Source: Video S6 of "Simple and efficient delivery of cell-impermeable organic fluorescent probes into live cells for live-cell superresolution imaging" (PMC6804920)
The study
The authors test peptide vehicles meant to carry organic dyes that do not cross the cell membrane into cultured live cells, and use the dyes for structured illumination microscopy (SIM) of organelles.

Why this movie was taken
It is one of a set of dual-colour SIM recordings of two organelles in the same live cell. Wild-type human U-2 OS cells were incubated for 1 h with the peptide PV-1 (4 µM), Tubulin-Atto 488 (5 µM, labels microtubules) and Morph-Alexa 647 (3 µM, labels lysosomes). In the frames microtubules appear green and lysosomes magenta (colours inferred from the shapes; the paper's text does not state them). Single panel: an enlarged crop of a boxed region from a larger field. 25 frames; the printed clock runs from 00:00 to 03:12 (min:s), so about 8 s apart if evenly spaced. The label '4 frames/s', printed against the clock, appears to be the playback rate. Scale bar 1 µm.

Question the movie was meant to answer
How do lysosomes and microtubules behave relative to each other over about three minutes?

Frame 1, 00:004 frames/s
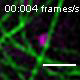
Lysosomes, the cell's acidic digestive compartments, travel through the cytoplasm of this U-2 OS cell along microtubules. In mammalian cells generally, dynein pulls lysosomes toward the minus ends, usually near the cell centre, and kinesins carry them toward the plus ends at the periphery. Opposing motors, tethers and microtubule crossings make this traffic stop-and-go: runs of up to about a micrometre per second, broken by long pauses. The tracks themselves can bend, slide, grow or shrink. The recording asks whether a lysosome stays with a track, switches tracks or lets go, and whether the two move together. At about 8 s per frame, it can catch pauses and net displacements but would miss the details of a fast run.

At the start, a single compact Morph-Alexa 647-labelled lysosome, roughly 0.3 µm across, lies against the side of a long Tubulin-Atto 488-labelled microtubule or thin bundle. It sits about half a micrometre from a bright junction where other microtubules meet or cross that track; the extra brightness probably reflects overlapping filaments. This closeness suits a docked or motor-bound lysosome, but one frame cannot show attachment, motion or microtubule polarity, and the two could simply be neighbours within the resolution of SIM.

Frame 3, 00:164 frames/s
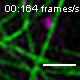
The lysosome moves along the flank of its microtubule, away from the junction, covering about half a micrometre in 16 s. It creeps roughly 0.1 µm in the first 8 s, then about 0.4 µm in the next 8 s. Its path runs parallel to the filament, which stays nearly in place, so sideways bending of the track did not carry it. This makes mere neighbours less likely and favours motor-driven transport, although two steps cannot rule out diffusion beside the track, and lengthwise sliding of an evenly labelled filament would be hard to see.

The average speed, about 0.03 µm/s, is well below that of an uninterrupted motor run. The lysosome probably made a short run between pauses, or opposing motors or tethers slowed it. Without known polarity, neither dynein nor kinesin can be named.

Neighbouring microtubules meanwhile shift sideways by 0.1–0.2 µm, including the kinked one facing the track, so the network is flexing, probably under motor or actomyosin forces.

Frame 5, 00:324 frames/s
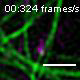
The lysosome pauses, then reverses, the stop-and-go, bidirectional behaviour expected when opposing motors compete. It stays almost still for about 8 s, then appears roughly 0.9 µm back toward the junction by 00:32, an average of at least 0.1 µm/s. The junction itself shifts only about 0.2 µm, so network movement alone cannot explain the trip. The displacement runs parallel to the track, which favours motor transport, but distance alone is not proof: in other cells lysosomes diffuse on average fast enough to spread more than a micrometre in 8 s (PMC3908945). No other comparably bright lysosome lies nearby, so it is very probably the same one.

The track separates into two strands about 0.2 µm apart during the pause, each roughly half as bright as the track looked before, so it is a bundle of at least two filaments. They are back together, over most of their length, by 00:32. The lysosome ends against the fainter strand running into the junction, overlapping its tubulin signal. It may have switched between dynein and kinesin on one filament, or moved onto an oppositely oriented neighbour; polarity is unknown. Its dimmer, drawn-out shape could be real stretching or movement during SIM acquisition.

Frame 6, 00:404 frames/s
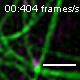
The lysosome keeps heading the same way, now reaching the microtubule junction, which makes its reversal a sustained displacement rather than a brief back-step. It covers about 0.45 µm in 8 s, roughly 0.06 µm/s and slower than the previous jump, while the junction shifts only about 0.1 µm in a similar direction. Network drift therefore contributes little, and motors probably still pull it.

The lysosome now sits in the narrow wedge where two microtubules converge: the long track and the fainter filament leaning in from the kinked neighbour. Its edge overlaps tubulin signal on the neighbour's side and at the junction, so it may be touching more than one filament. In other cells, lysosome-related vesicles pass, pause, switch or reverse at such crossings, and stop most readily where the filaments are spaced about as closely as the vesicle is wide (PMC5482975). The slowing here would fit, but one interval cannot show it.

The track's separated strands now look like one filament down to the junction, so they have drawn together again, as the flexing network would allow.

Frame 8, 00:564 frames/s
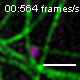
The lysosome reverses again and appears to leave the junction along a different microtubule from the one it first followed. It backs about 0.4 µm out of the wedge in 8 s, then stays within about 0.1 µm over the next 8 s. It pauses beside the fainter filament leaning in from the kinked neighbour, its edge overlapping that tubulin signal, while a gap separates it from the original track. This supports the earlier suggestion that it touched more than one filament at the crossing. Motors probably engaged the second microtubule and pulled it off the first, though a released lysosome could diffuse this far in 8 s. Its upper edge also reaches the line of the thin microtubule that crosses the original track, so a third filament may help to hold it.

The original track loses a strand, just after the lysosome has left it. At 00:48 the track is still bright as far as the junction; by 00:56 its stretch next to the junction has fallen to about the level of one filament, while the part farther out stays bright. One strand of the bundle has probably shortened from the junction end, by depolymerization or by sliding back; tilting out of focus is less likely because the boundary is sharp and neighbouring filaments keep their brightness.

The junction moves only about 0.1 µm in total, so network drift did not carry the lysosome out. The lysosome is compact again, so its earlier elongation was transient.

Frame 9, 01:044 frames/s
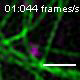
The lysosome stays paused beside the filament leaning in from the kinked neighbour, moving less than about 0.05 µm in 8 s and extending its stop to roughly 16 s. A released lysosome would probably wander farther, so this weakens free diffusion and favours a hold, by inactive or opposing motors or by a tether. Crowding or a cage of surrounding filaments could also confine it. Its lower edge still overlaps tubulin signal, while a gap still separates it from its original track.

That track goes on losing its second strand. The boundary between its bright and dim parts, which lay about 1.3 µm from the junction at 00:56, has moved outward by a further 0.4 µm or so, leaving most of the visible track as one filament. A steadily retreating end suits a shrinking microtubule, or one sliding lengthwise away. The lysosome does not follow it, so it is not riding that strand.

The network also moves around the stationary lysosome: the junction shifts by less than about 0.1 µm and the kink slips slightly. Neither carries the lysosome along, so any hold is local or loose enough to let the filaments slide or bend. Above the kink, the strong strand parts again into two about 0.2 µm apart, which supports earlier convergence of two filaments.

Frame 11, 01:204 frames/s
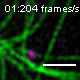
The lysosome ends its near-standstill with a slow shift, now largely in step with the microtubules around it. It moves about 0.05 µm by 01:12 and 0.1 µm by 01:20, while the junction shifts about 0.15 µm in a similar direction. Their separation grows by less than 0.1 µm, so much of this movement is probably passive: a tether, idle motors or crowding could let the network carry it. The thin microtubule that crosses the original track sinks toward the junction as well, by about 0.2 µm between 01:12 and 01:20, and its inner end lies against the lysosome's upper side, so it could push or carry the lysosome too. A sideways component, away from the original track, could be local filament bending, slow motor movement or diffusion.

The network deforms unevenly. The kink moves less than the junction and the long track, now one filament, tilts, so uniform drift cannot explain everything. The filament beside the lysosome bends toward the neighbouring bundle and appears to merge with it in a brighter strand leading to the junction, probably by overlap or bundling. The lysosome stays close to all of these, so which one holds it, if any, is unclear.

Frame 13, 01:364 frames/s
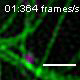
The lysosome stays parked while the microtubule network carries it along, strengthening the case for local coupling. It moves about 0.1 µm in each 8 s interval, first toward the junction's side of the network and then sideways, away from its original track, for a net shift of roughly 0.14 µm. The junction shifts almost equally in the same direction, leaving their separation near 0.5 µm, so no motor run is needed. The steps match less closely than the total, as a flexible tether, weakly bound motors or confinement would allow.

The filament from the kink now runs more clearly down to the lysosome, whose lower edge abuts the bright bundle. The lysosome is thus wedged where the two converge; motors engaging both could hold it in a tug-of-war, but so could crowding.

The thin microtubule that crossed the long track bows. It leaves its old position within 8 s, and the oblique strand that appears nearby is the flank of an arch: in the wider view of the same cell the filament stays continuous and bulges sideways by about half a micrometre beyond this region. Such an arch suggests compression or lengthwise sliding against a fixed point, probably driven by motors, although no force was measured. The kink barely follows the junction, so the deformation is local.

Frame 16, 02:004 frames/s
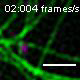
The lysosome breaks out of its parking place and moves about 0.35 µm away from the junction toward the kink, now independently of that part of the network. It shifts less than 0.1 µm in each of the first two 8 s intervals, then about 0.25 µm in the last, while the junction stays within roughly 0.05 µm. A gap opens between it and the bright bundle, so any hold there has given way.

Meanwhile the thin crossing microtubule that had bowed away swings back. Its outer stretch flattens beside the bundle by 01:44, a straight inner stretch over the lysosome to the kink is clear by 01:52, and by 02:00 the whole filament lies straight and has swept sideways toward the kink. In the last interval its crossing point on the long track slides about 0.3 µm, similar to the lysosome's step, and the lysosome sits just beside it. The moving filament may have carried the lysosome through a motor or tether. However, the path also follows the filament running up to the kink, so a short motor run along that one is equally plausible.

The recovery shows that this filament had bent rather than depolymerized, and that its bending is reversible within about half a minute.

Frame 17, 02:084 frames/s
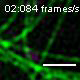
The lysosome reverses once more and moves back toward the junction, re-entering the wedge between its original track and the filament from the kink. It covers about 0.35 µm in 8 s, roughly 0.04 µm/s, cutting its distance from the junction from about 0.8 to 0.4 µm. The junction moves only about 0.1 µm toward it, so network movement there explains a minor part.

The crossing filament also swings back toward the junction, but its crossing point shifts only about 0.15 µm. Sideways carriage by this filament could thus supply part of the trip, but not the component along the filament, toward the original track, which would need motors or diffusion. The filament from the kink bends toward the original track as well, with the lysosome still alongside, so it may contribute.

The crossing filament's inner stretch is barely traceable, and the lysosome looks dimmer, drawn out to about half a micrometre along its direction of travel. Its total signal hardly falls, so movement during SIM acquisition, or real stretching, explains this better than loss of label.

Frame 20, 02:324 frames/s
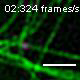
The lysosome reverses again, leaves the wedge and reaches the thin crossing microtubule where it meets the strand from the kink. It barely moves by 02:16, then goes about 0.25 µm by 02:24 and 0.1 µm more by 02:32, while the junction barely moves. The filament from the kink swings sideways by about 0.2 µm with the lysosome beside it, so the sideways part could be passive carriage. The lengthwise part looks more independent: a gap of nearly 0.2 µm to the crossing filament closes until their signals overlap. Motors probably supplied that part, though so short a step could be diffusion. Overlap suggests capture at an intersection but does not prove a track switch.

The kinked bundle opens between 02:16 and 02:24: its stronger strand straightens and a fainter one separates, as if a link or bending force were released. The crossing filament's inner stretch reappears by 02:16, favouring temporary defocus or motion over depolymerization, although rapid regrowth is possible.

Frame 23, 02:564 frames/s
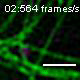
The lysosome backs slightly away from the intersection and parks again, without clearly letting go of the crossing microtubule. It moves about 0.13 µm toward the junction by 02:40, then shifts by less than 0.1 µm over the next 16 s. The crossing filament's point on the original track moves the same way by about 0.1 µm, so passive carriage could explain most of the step, with diffusion or motors supplying any rest. The lysosome now rests on the flank of the filament from the kink with its upper edge still against the crossing filament, and a clear gap separates it from its original track. This repeats the earlier halt there, favouring a local hold by a tether or balanced motors, though the surrounding filaments could also cage it.

The kink re-forms within the first 8 s as the strand beyond it dims and its neighbour brightens, so the earlier straightening was reversible, probably through changing bending forces or filament linkage. The bundle beside the junction meanwhile opens into separate strands, and by 02:56 the kink filament can be traced along the lysosome into the junction.

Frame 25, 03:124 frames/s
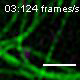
The lysosome stays parked beside the filament from the kink and drifts with the local network, ending the recording without another clear run. It moves less than 0.1 µm by 03:04, then about 0.15 µm toward the junction by 03:12, while the nearby kink filament and the inner part of the crossing microtubule shift the same way by about 0.1 µm. Passive carriage through a tether, idle motors or crowding is therefore almost enough. Its upper edge still abuts the crossing filament's inner end.

The network is remodelling unevenly. The crossing filament's outer stretch bends down and merges with the bright bundle that leaves the junction, about 0.2 µm of it between 02:56 and 03:04. Its crossing point slides about 0.2 µm toward the junction, mostly in the last 8 s, as the long track itself swings sideways by a similar amount. The bundle leading into the kink splays into two strands.

Over three minutes, the lysosome shuttled within about 1.3 µm, left its first track and alternated motor-like steps with pauses in which the flexing network carried it. Its label has faded to about a quarter of its starting signal, and other lysosomes in the cell fade to roughly 0.3–0.5, so this is probably mostly bleaching rather than loss of contents.

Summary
In this U-2 OS cell, one Morph-Alexa 647-labelled lysosome shuttled within about 1.3 µm through a flexing microtubule network, combining motor-like steps with passive drift. It moved along its first Tubulin-Atto 488-labelled track, away from a junction (00:00–00:16), paused, then jumped back about 0.9 µm (00:24–00:32) and entered the junction's wedge by 00:40. It backed out beside a different filament by 00:48 and stayed near it until about 01:52, at times shifting with the junction. Just after it left, one strand of the first track retreated from the junction (00:48–01:12). The lysosome then moved toward the kink (02:00), back into the wedge (02:08) and out to a thin crossing filament (02:32), before settling between that filament and the one from the kink and drifting with them until 03:12. In mammalian cells, dynein and kinesins drive lysosomes in opposite directions and tethers hold them, which could explain these reversals and halts. The network itself bent, bowed and split, apparently under forces the movie does not identify. Neither motor was imaged and track polarity is unknown.

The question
Partly. The movie shows that the lysosome stays near microtubules but is not fixed to one: it follows its first track (00:00–00:16), leaves it at the junction (00:40–00:48), then remains beside other filaments through most of the recording. Their movements are sometimes matched (01:12–01:36, 02:32–02:40, 03:04–03:12) and sometimes independent (00:24–00:32, when the junction moved only about 0.2 µm). At 01:52–02:00 the lysosome moved independently of the junction but much as the crossing filament swept. The 00:24–00:32 jump, parallel to the track, is the best evidence for motor transport, although freely diffusing lysosomes in other cells can travel as far in 8 s (PMC3908945). Attachment, track switching and motor identity remain inferred: SIM cannot separate contact from close proximity, 8 s gaps hide paths, and this is one lysosome.

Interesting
First, the lysosome repeatedly halted near filament intersections. These may be switching or tethering sites, or simply cages; in other cells, vesicles of similar kind pause where crossing filaments are about as closely spaced as the vesicle is wide (PMC5482975). Confidence is low to moderate. Tracking many lysosomes at sub-second intervals in 3D, with dynein or kinesin-1 inhibited, would test this.

Second, the network bent reversibly. The crossing filament bowed sideways by about half a micrometre around 01:28–01:36 and was straight again by 02:00, and the kink straightened by 02:24 and re-formed by 02:40. This suggests reversible loads, perhaps from actomyosin or motors, or flexible crosslinks. The bowing is clear in the wider view of the same cell; its cause is not. Imaging actin and crosslinkers, with blebbistatin treatment, would help.

Third, one microtubule probably shortened. Between 00:48 and 01:12 the first track fell from two-filament to one-filament brightness, starting at the junction end, with the boundary retreating more than a micrometre while neighbouring filaments kept their brightness. Depolymerization is the simplest reading, but a filament sliding lengthwise would look similar. Confidence is moderate. Elsewhere in this small region change was mainly bending, so most filaments may be stable, or stabilized if the tubulin probe is taxane-based. EB3 comet tracking in cells with and without the probe would distinguish these possibilities.

